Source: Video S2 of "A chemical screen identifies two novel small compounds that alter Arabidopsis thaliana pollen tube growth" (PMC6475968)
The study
The authors test small synthetic compounds from a chemical library on pollen grown in liquid medium, mainly from Arabidopsis thaliana. They examine germination, tube growth, cell wall deposition, superoxide and the inside of the tube.

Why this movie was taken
It is part of the live imaging of actin filaments. The pollen expresses pLAT52::lifeact-mEGFP, a live marker that labels actin filaments (green). The pollen was grown for 6 h with Disruptol-A, one of the library compounds; the concentration used for these follow-up tests was 10 µM, with DMSO at 0.3%. A separate movie shows an untreated tube after 6 h. There is a single panel with one green channel, taken on an inverted confocal microscope. One image was taken about every 3 s for 5 min (2.915 s in the methods). No clock or scale bar is visible in the first and last frames. The file has more frames than distinct images, so images repeat.

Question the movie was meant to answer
After 6 h with the compound, how are actin filaments arranged along the tube and at its end, do they move, and does the tube change in length or shape over 5 min?

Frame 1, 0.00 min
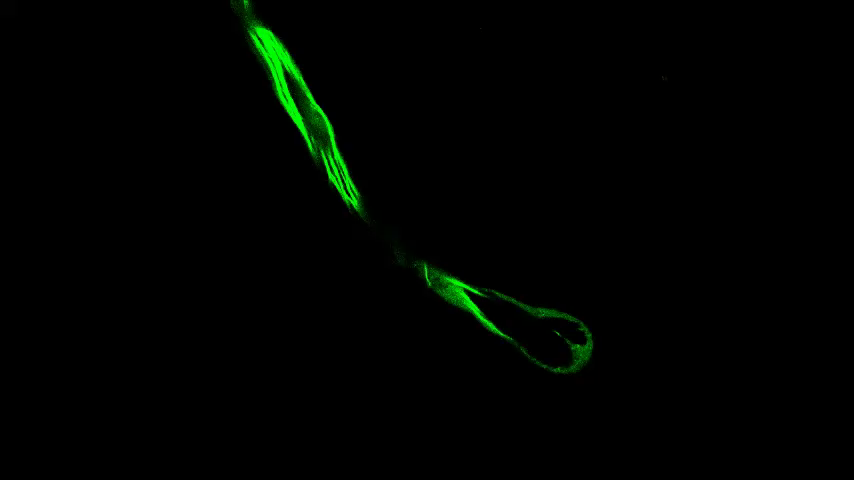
A pollen tube is a single cell that elongates only at its tip, normally to carry two sperm cells to an ovule. In a growing tube, as known from other work, long actin cables in the shank carry myosin-driven organelles and vesicles forward, while a fringe of short, fast-turning filaments just behind the apex helps deliver wall material to the tip. Vacuoles usually stay well behind a clear zone packed with vesicles. Lifeact-mEGFP reports where actin filaments lie, and this movie asks whether 6 h with Disruptol-A has altered their layout and movement, and whether the tube still extends.

The shank still holds actin in thick, mostly lengthwise bundles, which part around a weakly labelled region, perhaps an organelle or cytoplasm poor in filaments. The end of the tube looks unlike a normal growing tip: it is swollen, and its cytoplasm is squeezed into a thin peripheral layer around a large unlabelled space, probably a vacuole. Bundles taper into that layer, with only diffuse signal and a short strand near the apex, and no distinct subapical fringe. The dim stretch between shank and swelling may simply lie outside the focal plane. Growth and filament movement cannot be judged from one frame.

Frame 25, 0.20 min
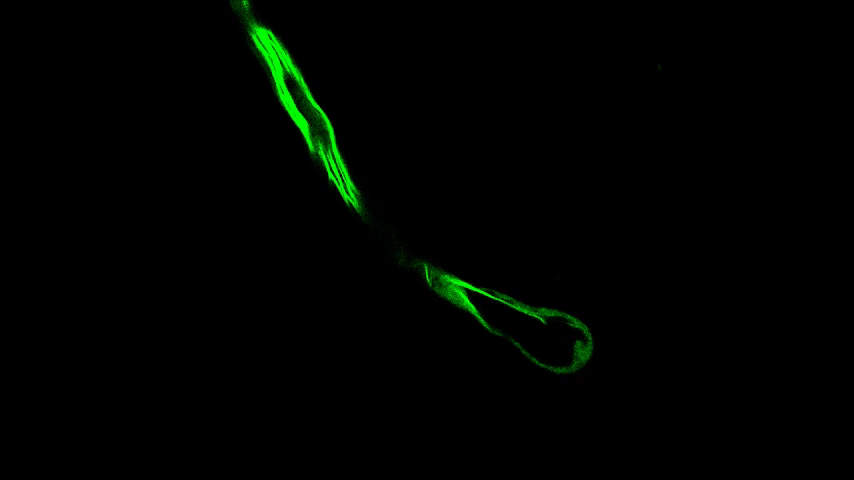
Actin in the swollen end is still mobile after 6 h with the compound. The short strand noted near the apex now looks like the visible part of a longer bundle. Over about 12 s a faint link joins it to the bundle entering from the shank. The joined bundle then brightens and shifts toward one flank, while its apical connection fades and the apical cytoplasm loses its pointed extension. Probably this is a transvacuolar strand, a thread of cytoplasm with an actin core, that swung into focus and was remodelled or pulled away from the apex by myosin activity or streaming. It fills in between two existing pieces, which fits movement into focus better than growth from one end. Such a strand strengthens the case for a vacuole in the swelling. At the same time, the bright bundle on the opposite flank recedes toward the neck, by sliding, disassembly or leaving focus, so the two flanks exchange their strong actin.

Shank bundles shift only slightly and keep their lengthwise order, but the cytoplasm between them is moving: a patch of diffuse label brightens in the weakly labelled region at about 0.10 min and has faded by 0.20 min, probably as streaming carries material through the focal plane. The tip outline does not advance, though 12 s is too short to rule out slow growth, and no subapical fringe appears.

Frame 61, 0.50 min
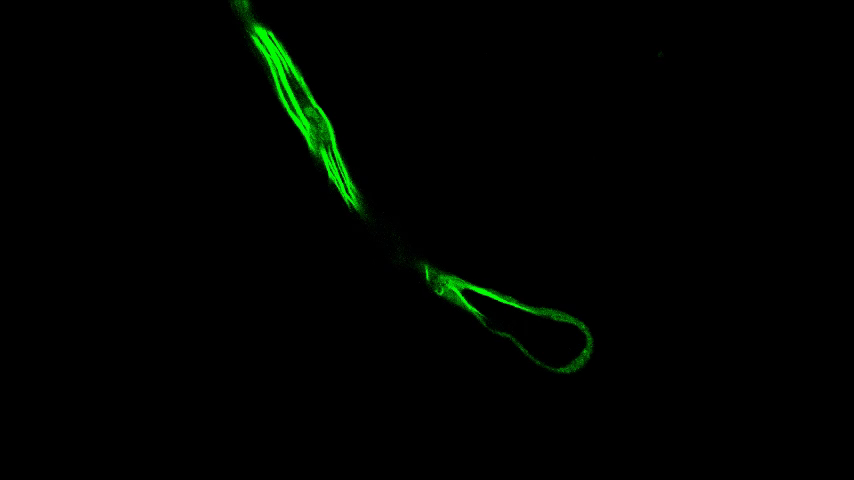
The cell is still transporting its contents and rearranging its actin. In the shank, a rounded patch of diffuse lifeact signal emerges at the tipward end of the weakly labelled region by about 0.40 min, then moves toward the grain with similarly labelled cytoplasm filling in behind it. Myosin-driven streaming probably carries it; it could be a pocket of cytoplasm, or a nucleus containing unbound reporter. The neighbouring thick bundle meanwhile separates into two strands, so the shank actin is not frozen, though it stays lengthwise.

In the swelling, the loose end of the strand joins the peripheral layer by about 0.30 min, and the apical lump of cytoplasm flattens along the wall. This fits a transvacuolar strand being absorbed after losing its apical connection. A small actin curl appears at the neck from about 0.35 min, perhaps a buckled bundle or actin around an organelle. The tip neither advances nor forms a fringe, so this motility is not producing visible growth.

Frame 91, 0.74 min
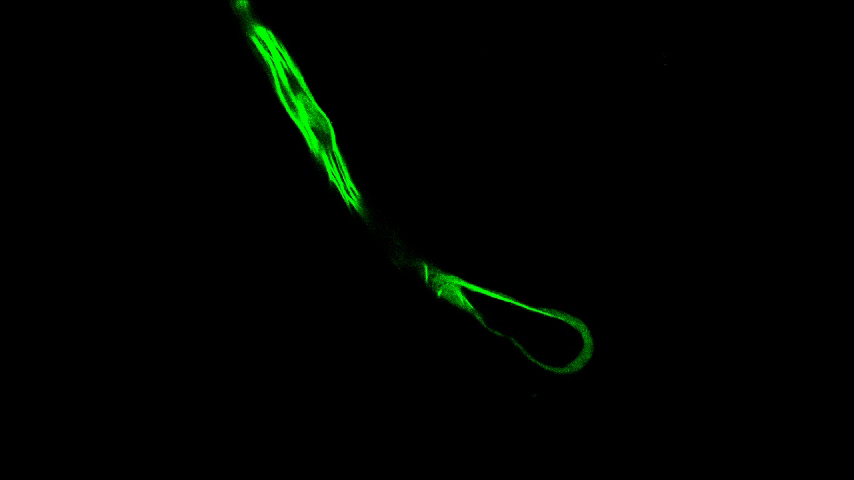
Streaming in the shank continues, and the moving patch now looks more like a pocket of cytoplasm than a nucleus. The rounded patch drifts toward the grain until about 0.62 min but loses its outline. From 0.66 min an unlabelled gap opens on its tipward side, while brighter, irregular signal gathers grainward beside the central bundle. Cytoplasm probably squeezes between vacuolar compartments as it is carried along the actin, though bundles shifting through the focal plane could add to the brightening. The bundles themselves stay lengthwise.

In the swelling, the actin curl tightens into a small ring by about 0.66 min and is a short rod by 0.74 min, as expected if a looped bundle is compacting or turning edge-on. The bright bundle on one flank becomes thinner and reaches farther toward the apex; the opposite one shortens or leaves focus. The apical cytoplasm spreads more evenly along the wall. The apex still neither advances nor builds a fringe, so actin rearrangement remains uncoupled from visible growth.

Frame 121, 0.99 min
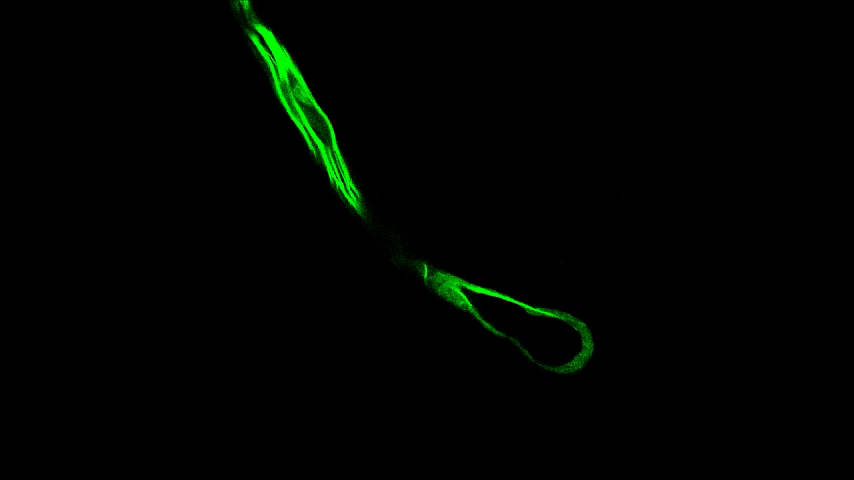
Streaming carries the shank's cytoplasm farther toward the grain while the actin tracks stay in place. The diffuse patch leaves the widest part of the shank, and the poorly labelled space behind it enlarges, gaining a curved, oblique boundary by 0.95 min. That clean edge suggests an organelle or vacuolar compartment pressing against cytoplasm. The space keeps a faint haze, unlike the dark lumen of the swelling, so a vacuole is less certain here. The irregular signal beside the central bundle clears early, leaving distinct strands, and by 0.99 min bundles farther grainward appear more tightly merged; sliding together or a change of focus could explain this.

In the swelling, cytoplasm along the weaker flank thickens near the neck, probably through streaming. One short actin rod at the neck persists while its neighbour fades, by disassembly or leaving focus. The apex keeps its outline and still lacks a fringe, so transport continues without visible extension.

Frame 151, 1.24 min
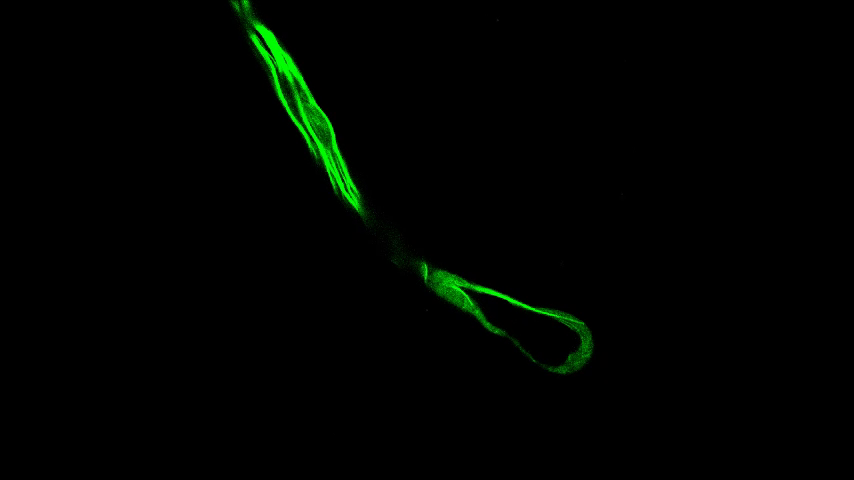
The shank's cytoplasm is still streaming, but its net direction may have reversed. The poorly labelled space stays dim until about 1.11 min, while irregular, partly filamentous signal brightens just grainward of it. That signal then fades as diffuse lifeact label fills the space from 1.16 to 1.24 min, as expected if cytoplasm moved back toward the tip, although material entering from another depth could look the same. This refilling weakens the earlier idea of a lasting vacuolar compartment there. The flanking bundles hold their lengthwise course.

In the swelling, actin now reaches closer to the apex: from 1.20 min, thin filaments splay from the brighter flank bundle into the apical shoulder, by elongation, sliding or movement into focus. Cytoplasm on the weaker flank thickens farther from the neck, with a curved bundle along its inner edge, and a small lump forms in the apical layer by about 1.16 min, both probably from streaming. These filaments are not a subapical fringe, and the tip still does not advance.

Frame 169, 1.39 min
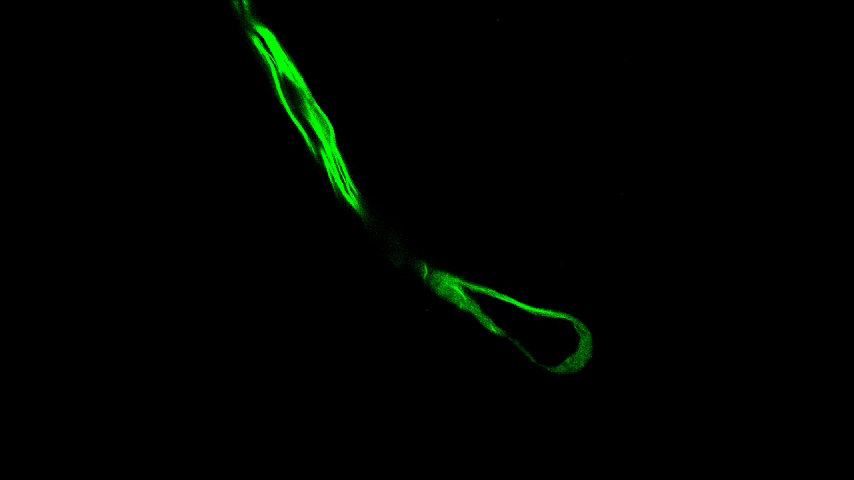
Actin bundles in the shank are moving sideways as well as serving as transport tracks. The central bundle starts as a sharp strand between two poorly labelled spaces. From about 1.29 min its grainward part blurs and shifts toward the flank bundle bordering the recently refilled space. By 1.39 min the two are closely packed, the diffuse cytoplasm between them is squeezed into a narrower pocket, and the space on the opposite side has widened. Bundling by crosslinkers or myosin-driven sliding could draw them together, as could an unlabelled compartment pushing from the widening side; tilting out of focus may explain the blur.

In the swelling, the filaments that splayed into the apical shoulder gather against the wall by 1.34 min, so that spread was transient. The apical lump sharpens briefly, then flattens, probably as streaming redistributes it. Cytoplasm on the weaker flank gains a brighter streak at its tipward end. The apex still neither advances nor forms a fringe.

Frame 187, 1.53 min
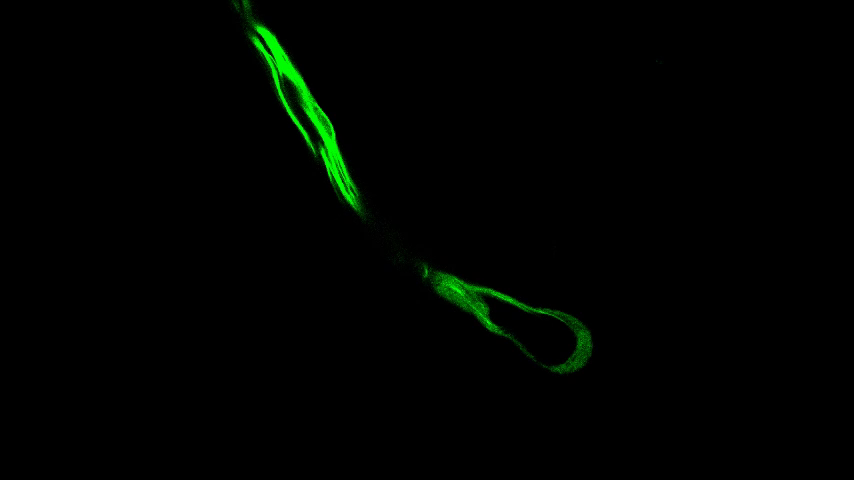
Cytoplasm is gathering at the neck of the swelling and pushing the vacuole-like lumen back toward the tip. From 1.44 min the inner edge of the weaker flank bulges into the lumen, and by 1.53 min a rounded mass fills the wedge where the two flanks meet. The actin bundle inside this mass now runs as a fine streak toward its tipward end, so streaming along that track probably delivers the material, although a lobe rising from another depth could look similar.

The opposite flank's bundle dims, mostly by 1.44 min, and bends toward the lumen. It may be loosening, losing filaments or tilting out of focus. The short rod at the neck dims over the same seconds, so a small shift of this part of the tube out of the focal plane probably contributes. Bleaching is unlikely because diffuse label in the apical cytoplasm loses little of its brightness. Cytoplasm shifts into the apical shoulder, where a thin filament lines the lumen side by 1.53 min, while the opposite apical side thins.

The shank bundles barely move and remain closely packed, so the sideways merging has paused. The apex still shows neither advance nor fringe.

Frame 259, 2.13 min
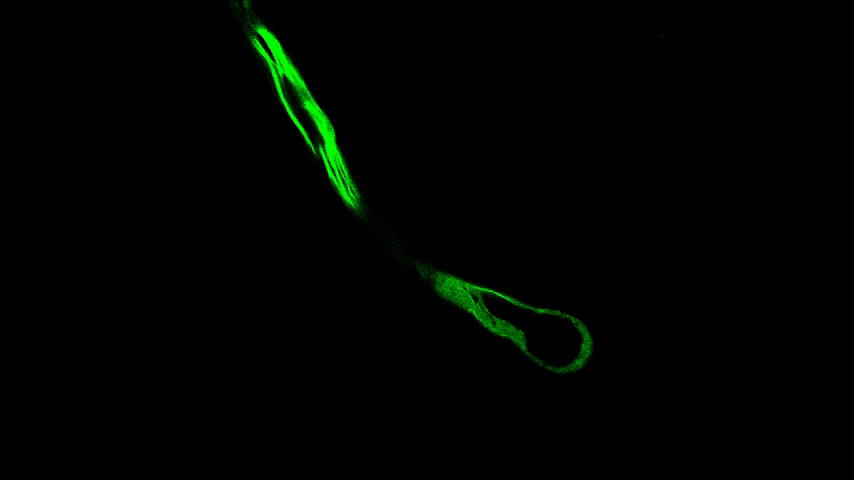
Streaming now carries the cytoplasm gathered at the neck tipward along the weaker flank. The bulge elongates steadily from about 1.7 min, its front advancing at roughly two shank widths per minute, and by 2.13 min ends in a blunt front well along the swelling, while the lumen reopens between the flanks near the neck. The mass was therefore a travelling packet, not a lasting accumulation. Its internal actin streak fades into diffuse label, so the track has left focus, loosened or disassembled. Small unlabelled spaces within the packet are probably organelles or vacuolar pockets; by 2.13 min a thin strand separates one such space from the main lumen.

The opposite flank's bundle brightens around 1.83 to 1.93 min, then thins again, favouring tilt or remodelling over progressive filament loss. The neck rod disappears into haze, and the apical shoulder's cytoplasm thins.

In the shank, the pocket between the merged bundles narrows further as they pack together. The apex still neither advances nor forms a fringe: delivery toward the tip persists without visible extension.

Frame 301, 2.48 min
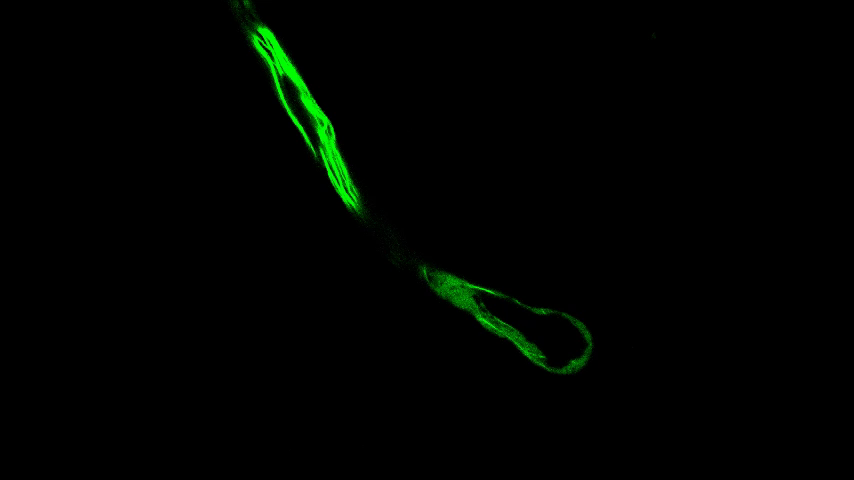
Streaming carries the cytoplasmic packet on the weaker flank almost to the apical layer, and actin bundles are again visible inside it. The packet's front moves steadily tipward, while its blunt end narrows to a taper by 2.48 min. From 2.30 min a bright streak appears in its rear part and persists, joined by 2.48 min by fine lengthwise filaments near the front. These are probably tracks for myosin-driven transport, either returning to focus or re-bundling from looser filaments; the streak's return makes lasting loss of actin here less likely.

A short actin rod reappears at the neck from about 2.30 min, so the earlier haze probably reflected defocus or temporary loosening. The opposite flank becomes thin and uneven, whereas cytoplasm thickens in the apical layer just ahead of the packet.

In the shank, part of the tightly merged bundle opens into separate strands by 2.48 min, showing that this packing is reversible unless focus shifted. The apex still neither advances nor forms a fringe.

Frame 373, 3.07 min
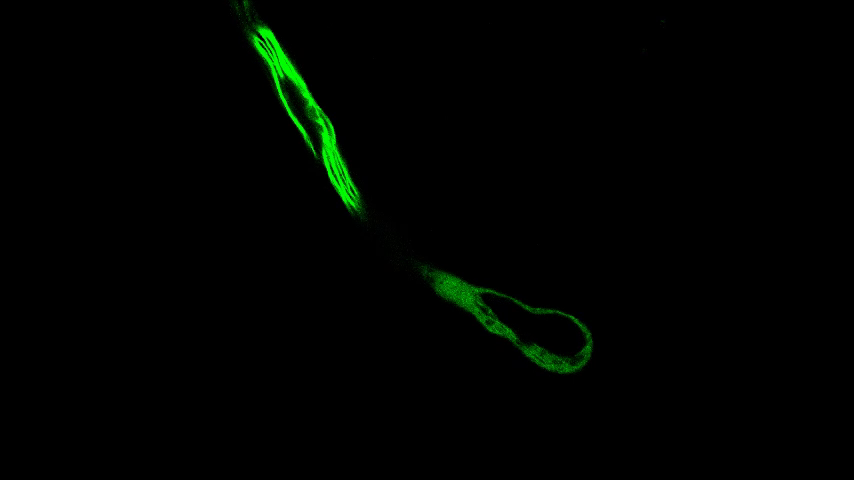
Streaming has now delivered the cytoplasmic packet into the apical region of the swelling, but the cell does not turn it into growth. Its front merges with the apical layer around 2.77 min. Its rear pulls clear of the neck cytoplasm from 2.87 min, leaving a thin bridge, and by 3.07 min the packet thickens the apical shoulder. A second mass follows from the neck, holding small unlabelled spaces, probably organelles or vacuolar pockets, so delivery appears to come in pulses. The packet's rear streak and the opposite flank's bundle lose their sharp actin signal by about 2.77 min, through loosening or defocus, so the recovered tracks were short-lived.

In the shank, an actin strand bows into the poorly labelled space at 2.57 min and subsides. A loop then forms from 2.87 min and gives way to a rounded, diffuse patch by 3.07 min. Probably the actin buckles around a passing organelle or cytoplasmic pocket. Most bundles stay lengthwise; the apex shows neither advance nor fringe.

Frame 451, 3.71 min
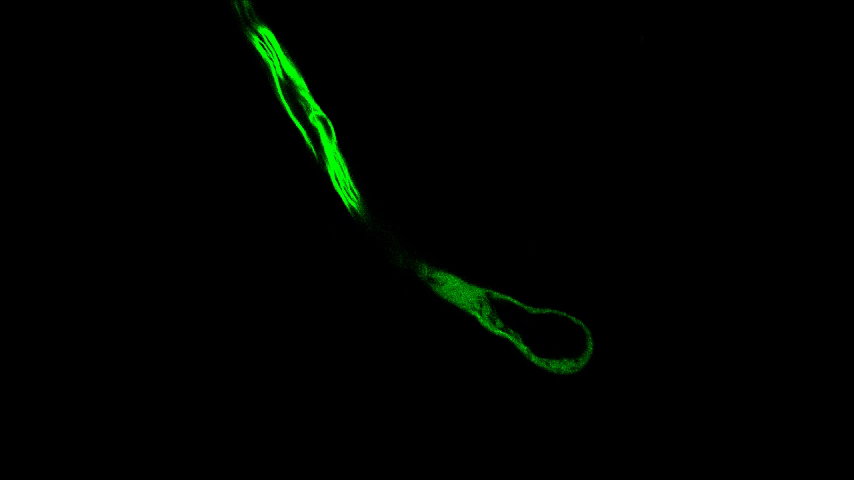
The shank's actin is buckling locally while its lengthwise bundles otherwise hold. The diffuse patch clears by 3.18 min, so it was transient. From 3.28 min a lens-shaped gap opens between the outer strand and the central bundle at the bend, briefly crossed by a filament. A bright spot at the gap's grainward end (3.61 min) gives way to a hook by 3.71 min, as expected if myosin-driven sliding folds a bundle back on itself. An unlabelled organelle may be holding the gap open; tilt through focus could also shape the hook.

In the swelling, the delivered packet shortens into a lump by 3.39 min, then flattens along the apical wall, so its cytoplasm is probably redistributed. The second mass does not repeat that journey: it thins along the flank, then cytoplasm thickens again near the neck, weakening the idea of regular pulses. Actin streaks return there from 3.18 min and mostly soften by 3.61 min, so tracks keep recurring. The apex neither advances nor forms a fringe.

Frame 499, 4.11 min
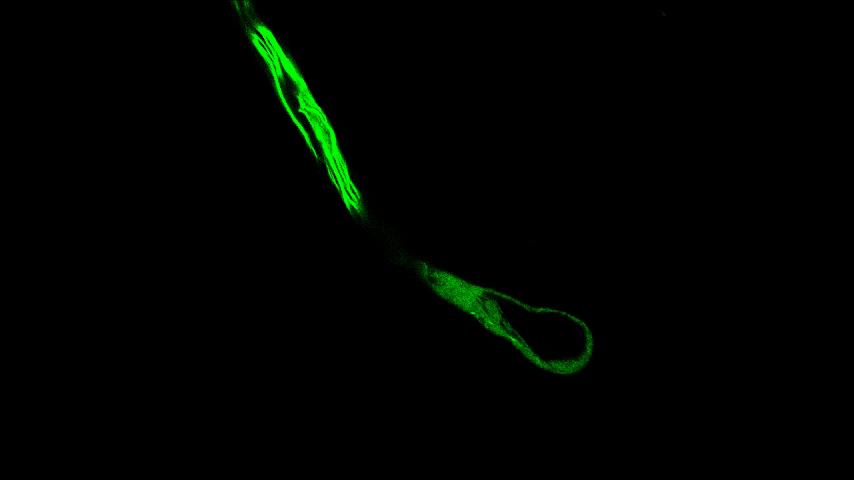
Actin bundles in the shank are sliding past one another, probably driven by myosin, and this closes the gap that opened earlier. The hook loses its curl by 3.78 min and blends into the central bundle by 3.84 min, so the fold was short-lived. From 3.91 min a loose actin end projects into the poorly labelled space, shifting quickly grainward by 3.98 min and then largely stalling. The lens-shaped gap narrows until fine filaments fill it at 4.11 min, while the loose end becomes blunt and hooked. An organelle leaving the gap could also let the strands close, and filaments tilting into focus may add to the filling. The strand on the opposite flank stays put, so the remodelling is local.

In the swelling, cytoplasm gathers again on the weaker flank near the neck, forming a rounded lobe by 3.91 min that lengthens slightly tipward, with a thin strand bordering the lumen. A short actin streak at the neck appears at 3.78 min and weakens by 4.11 min. The apical cytoplasm stays thickened at one shoulder, but the tip neither advances nor forms a fringe.

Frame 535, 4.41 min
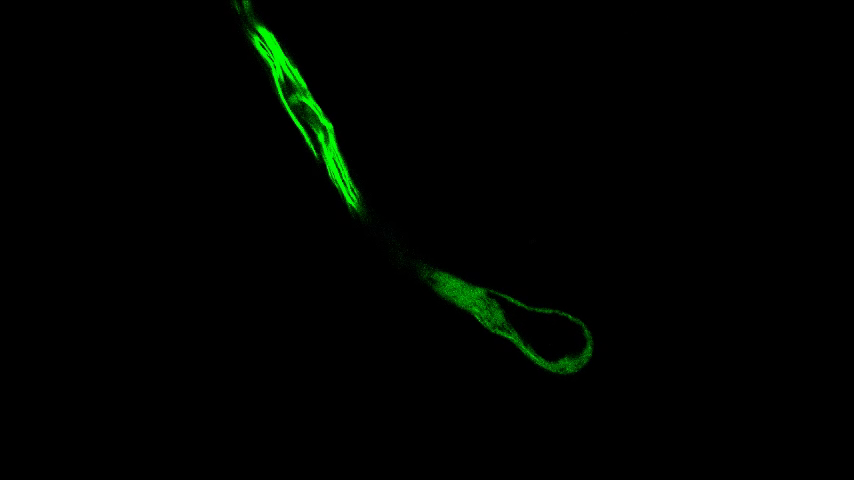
Shank actin is pulling apart where it had just closed up, so the closure noted at 4.11 min was temporary. The blunt, hooked end arches across the tube by 4.21 min. The fine filaments behind it then thin to a diffuse haze, leaving one bundle along the outer flank and a separate stub farther tipward by about 4.31 min. The outer bundle bends sharply at the stub's level, and the hooked end softens into a faint patch. Myosin-driven sliding has probably drawn the strands apart, perhaps around a passing organelle or pocket of cytoplasm; filament loss or tilt out of focus could also explain the haze. The strand on the opposite flank stays put.

In the swelling, the lobe near the neck becomes more compact as the unlabelled spaces inside it fill in and its thin border strand merges with it, probably through streaming. The neck streak is no longer distinct. Apical cytoplasm gathers into a small lump by 4.36 min, yet the tip neither advances nor forms a fringe.

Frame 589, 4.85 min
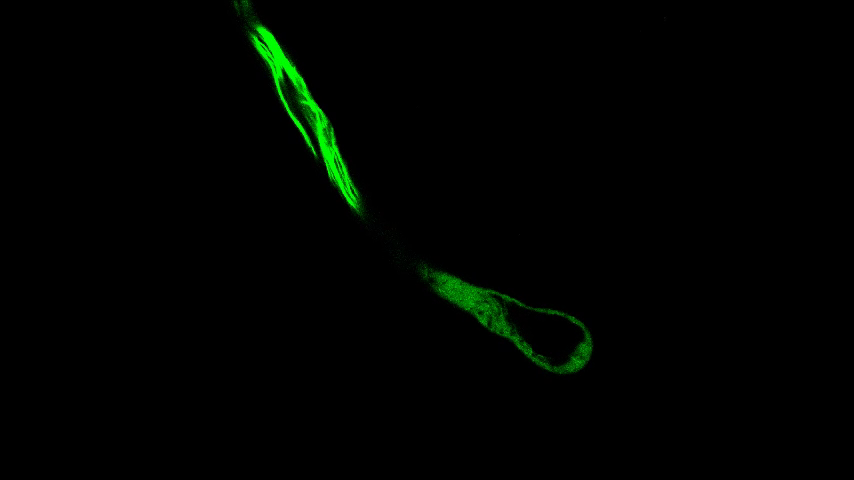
The shank's actin is folding and rejoining at the bend, so the separation noted at 4.41 min was also temporary. The faint patch swells into a rounded, diffuse pocket at 4.48 min and is gone by 4.55 min, as would fit cytoplasm carried past or out of focus. The outer bundle then doubles back into a hairpin by 4.63 min, which shortens into a hook. A small ring appears at 4.78 min, and by 4.85 min a continuous bundle spans the bend, leaving a short side branch. Myosin-driven sliding probably buckles and re-aligns these bundles, although tilt through focus could contribute. The opposite strand stays put.

In the swelling, the lobe near the neck turns from even haze into curved strands around unlabelled spaces, perhaps organelles or vacuolar pockets. The apical lump slides along the wall from one shoulder past the apex, probably by streaming. Over nearly 5 min, the tip has neither visibly advanced nor formed a fringe, despite active motility.

